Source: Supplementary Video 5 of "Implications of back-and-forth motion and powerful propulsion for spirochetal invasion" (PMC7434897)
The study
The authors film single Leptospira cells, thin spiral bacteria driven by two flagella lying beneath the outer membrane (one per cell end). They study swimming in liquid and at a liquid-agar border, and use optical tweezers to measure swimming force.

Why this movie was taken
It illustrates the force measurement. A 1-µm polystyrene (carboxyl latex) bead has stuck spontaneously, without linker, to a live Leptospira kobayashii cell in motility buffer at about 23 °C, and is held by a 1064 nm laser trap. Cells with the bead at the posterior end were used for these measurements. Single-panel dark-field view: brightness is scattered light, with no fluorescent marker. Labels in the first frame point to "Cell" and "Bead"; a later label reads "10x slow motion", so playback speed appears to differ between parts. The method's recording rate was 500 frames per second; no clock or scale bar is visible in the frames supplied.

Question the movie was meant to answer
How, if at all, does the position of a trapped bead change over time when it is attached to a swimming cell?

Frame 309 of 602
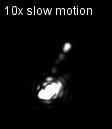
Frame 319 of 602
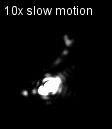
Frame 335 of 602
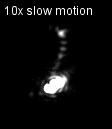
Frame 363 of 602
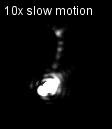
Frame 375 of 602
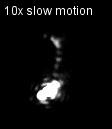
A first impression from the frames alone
The bead is held far off centre while the cell body barely turns. Seen: the bead sits forward and sideways of rest, by up to about two-fifths to one-half of its glare width, and creeps back only slowly while the outer helical turns stay nearly fixed. Established: at low Reynolds number, thrust from a helix disappears almost at once when rotation stops, and a trap then recentres a free bead quickly. Inference: something other than hydrodynamic thrust may hold the load, such as transient adhesion of the cell to glass, the bead wedged in a bend of the body, or a stalled motor carrying torque as elastic strain. If so, part of a measured 'swimming force' could be static anchoring.

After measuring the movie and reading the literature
A bacterium pulls hardest without visibly turning
In the one large pull of one trapped cell, a corkscrew-shaped bacterium kept a bead over a micrometre off centre for about 30 ms while the outer part of its body did not visibly turn, which hints that contact with something solid, not swimming thrust, bore the load, though no contact was seen.

First, the limits. This is one large excursion in one cell, and the glass is never seen. Contact, the explanation I favour, could not be tested directly. Two indirect signs of a clamped arm were absent: sideways jitter was no lower in the hold than at quiet rest, nor was the bead's scatter.

What is seen is solid. The bead climbs to 11.9 px from rest at frame 341, still sits at 10.7 px at frame 355, drops quickly to about 5 px, pauses for at least 16 ms, then returns. With the helix pitch as ruler the peak exceeds 1.3 um. Meanwhile the outer turns move 0.14 px per 4 ms, against 1.2-1.5 px during visible turning or release. The stillness covers the outer arm only: the two turns beside the bead shift by 3 and 6 px, and inner row bands do not pass as still. Nor is stillness special to load: of four still bouts in the outer band, three have the bead at rest.

The link between turning and load is the useful part. In 68 visibly turning frames outside the event, the bead's mean displacement vector was under 0.7 px long and its maximum 3.2 px. The largest load came without outer turning.

What carries it? The paper's coefficient linking rotation to thrust, 0.002 pN s, gives about 1.3 pN at 100 Hz, while its Fig 3D, the same event, plots about 28 pN. Its drag and stiffness predict recentring in a few milliseconds, yet the return pauses. These are inferences from published numbers. They favour an outside anchor, and slip-less crawling through adhesive outer-membrane components is already known in Leptospira. Against this, the 3.2 px seen during turning would itself be about 6 pN or more by Hooke's law, so wobble adds displacement or the model is too low.

The strongest rival is the trap: calibrated over about 50 nm and used beyond a micrometre, its real force may be well below 28 pN. A stalled motor or wedged bead alone cannot balance the trap, since those forces are internal.

The source paper plots the hold, the still stripes and the stepped return without remark, as stalled swimming. Three other movies opened show no trap hold. Its 24 force traces have no images, so I make no claim about them. Scoring those recordings, varying height over passivated glass, and calibrating the trap to a micrometre would decide it.

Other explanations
(a) Weak trap far from centre, about 0.25 as main cause, probably contributing. Fig 3B spans about +/-50 nm; the bead is over 1 um out. Non-Hookean force there is established knowledge; not tested here, and my search gave nothing for this setup. For: slow creep at 11 px. Against: the pause at 5 px (about 0.6 um) and turns fixed in the lab are less easily explained.

(b) Thrust from parts not seen or turning near the bead, about 0.15. For: proximal turns and the short arm change; stillness fails in the inner bands. Against: the paper's beta gives about 0.4 pN at 35 Hz for a whole cell.

(c) Aliased rotation, about 0.03. Needs near-multiples of 250 Hz; Fig 3D, made from the authors' recording, also shows near-vertical stripes.

(d) Stalled motor with elastic strain, alone about 0.04: internal torque cannot balance an outside force without an anchor (inference). Strain may accompany contact.

(e) Bead wedged or sliding on the body, about 0.08: forces internal to cell and bead cannot balance the trap, but tip-bead distance changes, so sliding may accompany.

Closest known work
Nearest for the event: PMC7434897 (opened), Fig 3D, read as stalled swimming force. Nearest for the mechanism: PMC8837006 (opened by passages; Nakamura review 2022), which describes Leptospira crawling as utterly slip-less, driven by body rotation and mediated by adhesive mobile outer-membrane components (citing Tahara et al.), and repeats about 17 pN as swimming force without, in those passages, linking the two. PMC10697978 (opened by passages): adhesivity inversely correlated with crawling, L. interrogans on kidney cells; no trap force. PMC7419657 not opened (abstract). PMC5976277 tried, not in the open collection. Left as new: for this one event, the note that the largest load coincides with still outer turns while visible turning goes with small displacement, and that the paper's own coefficients fall over tenfold short of the plotted force. Searches 21-23, 27-30, 33, 34 found no paper raising this.

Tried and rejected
Repeated frames: none. Glare change: cannot give a 12 px shift against 0.5-0.8 px rest scatter. Insensitive turn measure: rejected, it reads 1.2-1.5 px/step when turning is visible. Even frames: requests returned odd ones. Slip-less corkscrew advance in the rise: confounded by tip reorientation, not claimed. Tests that came out against a clamp: lateral jitter not reduced; bead scatter not reduced; still bouts mostly unloaded, 3 of 4; hold not still in the inner row bands.

